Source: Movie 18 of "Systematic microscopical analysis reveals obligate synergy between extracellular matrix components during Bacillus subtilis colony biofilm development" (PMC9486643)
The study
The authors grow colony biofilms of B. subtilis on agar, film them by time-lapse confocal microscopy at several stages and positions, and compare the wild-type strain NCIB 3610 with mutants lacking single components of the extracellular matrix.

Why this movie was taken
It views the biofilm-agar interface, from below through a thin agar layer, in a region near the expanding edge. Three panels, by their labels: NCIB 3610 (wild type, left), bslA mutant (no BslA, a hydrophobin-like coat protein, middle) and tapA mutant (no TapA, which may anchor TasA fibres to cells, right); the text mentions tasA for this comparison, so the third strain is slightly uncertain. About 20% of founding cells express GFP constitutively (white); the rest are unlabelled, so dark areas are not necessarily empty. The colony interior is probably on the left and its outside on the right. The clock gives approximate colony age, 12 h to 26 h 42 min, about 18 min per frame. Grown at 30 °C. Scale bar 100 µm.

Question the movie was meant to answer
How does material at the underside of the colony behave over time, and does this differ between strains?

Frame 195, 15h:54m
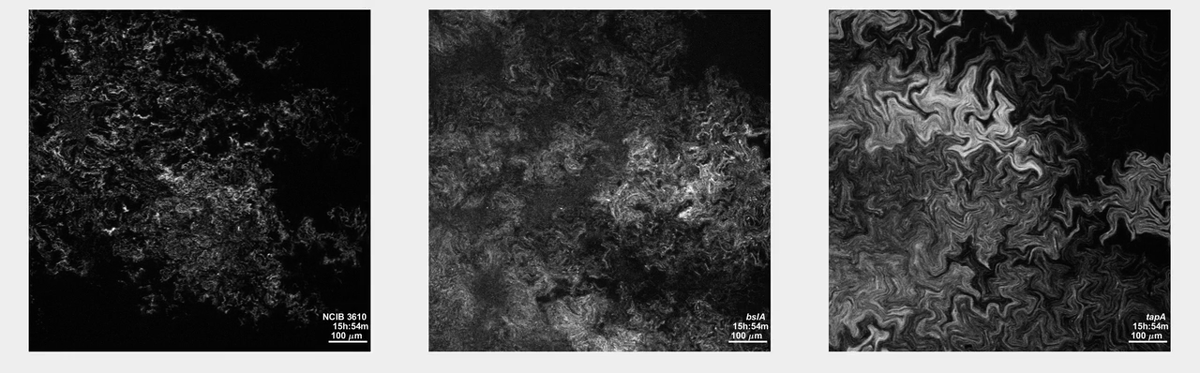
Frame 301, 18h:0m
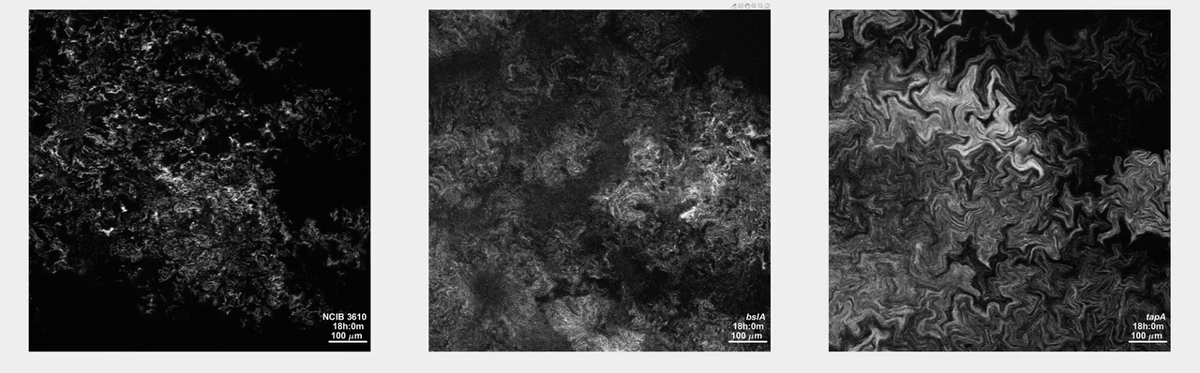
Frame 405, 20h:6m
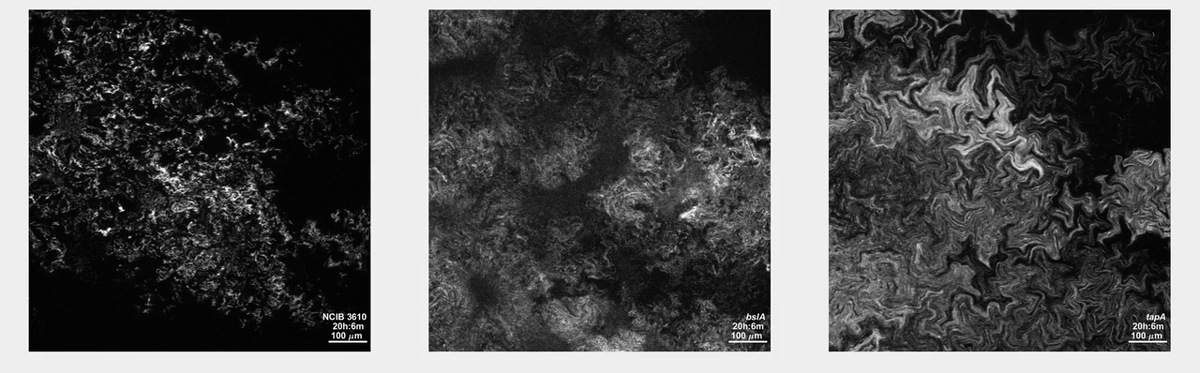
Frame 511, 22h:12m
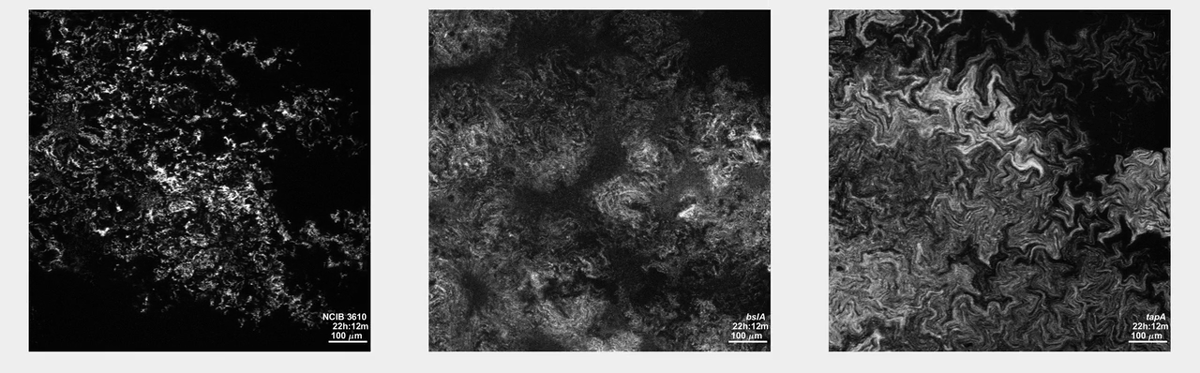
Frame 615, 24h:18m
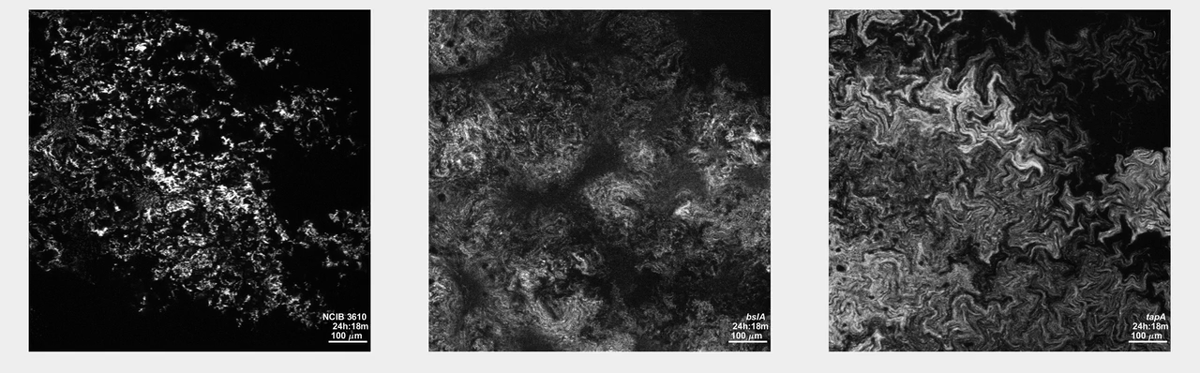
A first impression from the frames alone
Dim, hazy seams join into a branching network that divides the bslA layer into patches. Hazy strips appear among inner lineages by about 16 h and join by 18 h. They gain crisper borders by 24-26 h while patches on either side move at different speeds. Earlier notes found that their fine texture changes completely between images while adjacent chains persist. Channels with weak GFP and bright walls are known at this interface (PMC7823598). Inference: these are fluid-filled channels or lifted folds, perhaps with motile cells, and they take up the strain between patches.

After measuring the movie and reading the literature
Known channels under bslA biofilm; some close up
Under one bacterial colony lacking the coat protein BslA, dim strips appear and partly join, and at three of five testable strips the cell patches on either side slide towards each other; the authors already report channels with swimming cells here.

What cannot be settled comes first: the movie is a maximum projection every 18 min, so swimming, fluid and lifting off the agar are untested, and there is one bslA field.

Beneath this colony a continuous mat of cell chains becomes divided by dim strips. They are faint by 14 h, clear by 16 h, and two arms of the central one join by 18 h; the largest merger comes near 22 h. Seven pieces remain at 26 h, so 'network' is only partly right. The central strip loses almost half its light while neighbouring patches hold theirs, which speaks against bleaching or focus drift.

The strips differ in kind from the mat. Equally dim chains keep their pattern between images (correlation 0.61); two strips do not (0.10, 0.18), though they are about three times brighter than cell-free agar. Against a strong reading, the total change is the same size as in equally dim chains (7.92 and 7.86), so most is noise; only somewhat coarser structure changes 20-40% more. Moving cells fit, but are not shown.

Motion was tested over the whole panel, with pairs of points straddling each strip compared with pairs elsewhere. Three of five testable strips close, by medians of 45, 24 and 16 um in two hours, against -5 to 0 um for control pairs. One opens by 22 um and one does not move. In the northwest and central strips, the closing speeds up after 20 h, after the darkening began, and streaks from both sides run into the dark line and end there. That suits a crease taking in material; that the strips as a whole take up strain is not supported.

After 17 h the detector finds nothing in sipW, tapA tasA, epsH or tapA-labelled material, one movie each. The separate bslA movie is the same field. Fig. 7B shows similar dark branching lines in bslA at 48 and 72 h, as a still and with no motion.

The source paper already says the main thing: from below, wild type and bslA 'formed channels that hosted clusters of motile planktonic cells', bslA biomass 'folds in on itself', and channel architecture needs epsH and the tapA operon but not BslA. In Pseudomonas, buckled films form hollow channels that merge and hold swimmers; Vibrio films wrinkle and delaminate. What remains is timing, and closing at some strips in one field. The finding is real, mostly already reported, and of modest interest.

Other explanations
1. Static unlabelled lineages fill the seams, 7%. Against: the mid seam lost almost half its light; equally dim chains keep their structure; streaks run in and vanish. For: a few low-correlation areas are plain dark, sparsely labelled ground, and the two non-closing areas could be of this kind.
2. Lifted, out-of-focus fold without motile cells, 20%. For: explains haze, darkening and closing; most texture change is noise-sized. Against: 2-4 px excess of about 20-40% over static ground and the authors' statement. Not excluded by pixels.
3. Detector noise, bleaching or focus drift alone, under 5%. Against: panel mean rises (43 to 51) as seams fall; control pairs move little.
4. Dead, lysed or matrix-rich zones, 5%. Untested.

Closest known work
PMC9486643 (source, opened): same channels, motile cells and folding, for this very movie. Left over: timing, partial joining, and closing across 3 of 5 seams.
PMC9208754 (opened; nearest outside paper): P. aeruginosa in flow; isolated wrinkles merge over hours into a network of hollow, buckled channels with motile bacteria, shown by a local decorrelation map. Same sequence and similar readout; differs in species and setting, and it has depth and swimming measurements.
PMC7823598 (opened): B. subtilis agar interface, folds with low-GFP middle and bright walls in mature colonies.
PMC6453567 (opened): V. cholerae wrinkling then delamination from growth mismatch.
PMC6533293 (abstract only): buckling in chaining B. subtilis.

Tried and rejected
Temporal variance as proof of moving cells: equal to equally dim static chains (7.92 and 7.86). Convergence as a property of all seams: 3 of 5 close, 1 opens by 22 um, 1 is still. Movie 24 as a replicate: same field. WT channels: none with a fixed brightness cut; with a relative cut (1.5 x background) only 0.2-0.6% of area after 17 h, so the authors' WT channels were not confirmed in this dim panel. The detector also fires at early edges at 12-13 h in tapA, sipW and tapA tasA, and late detection in the bslA panel falls to 0.7% at 25-27 h although dark lines stay visible. Coarse tracking gave larger closing, replaced by full resolution. Seam width at half depth stayed about 75-100 um and is no clean sign of closing.

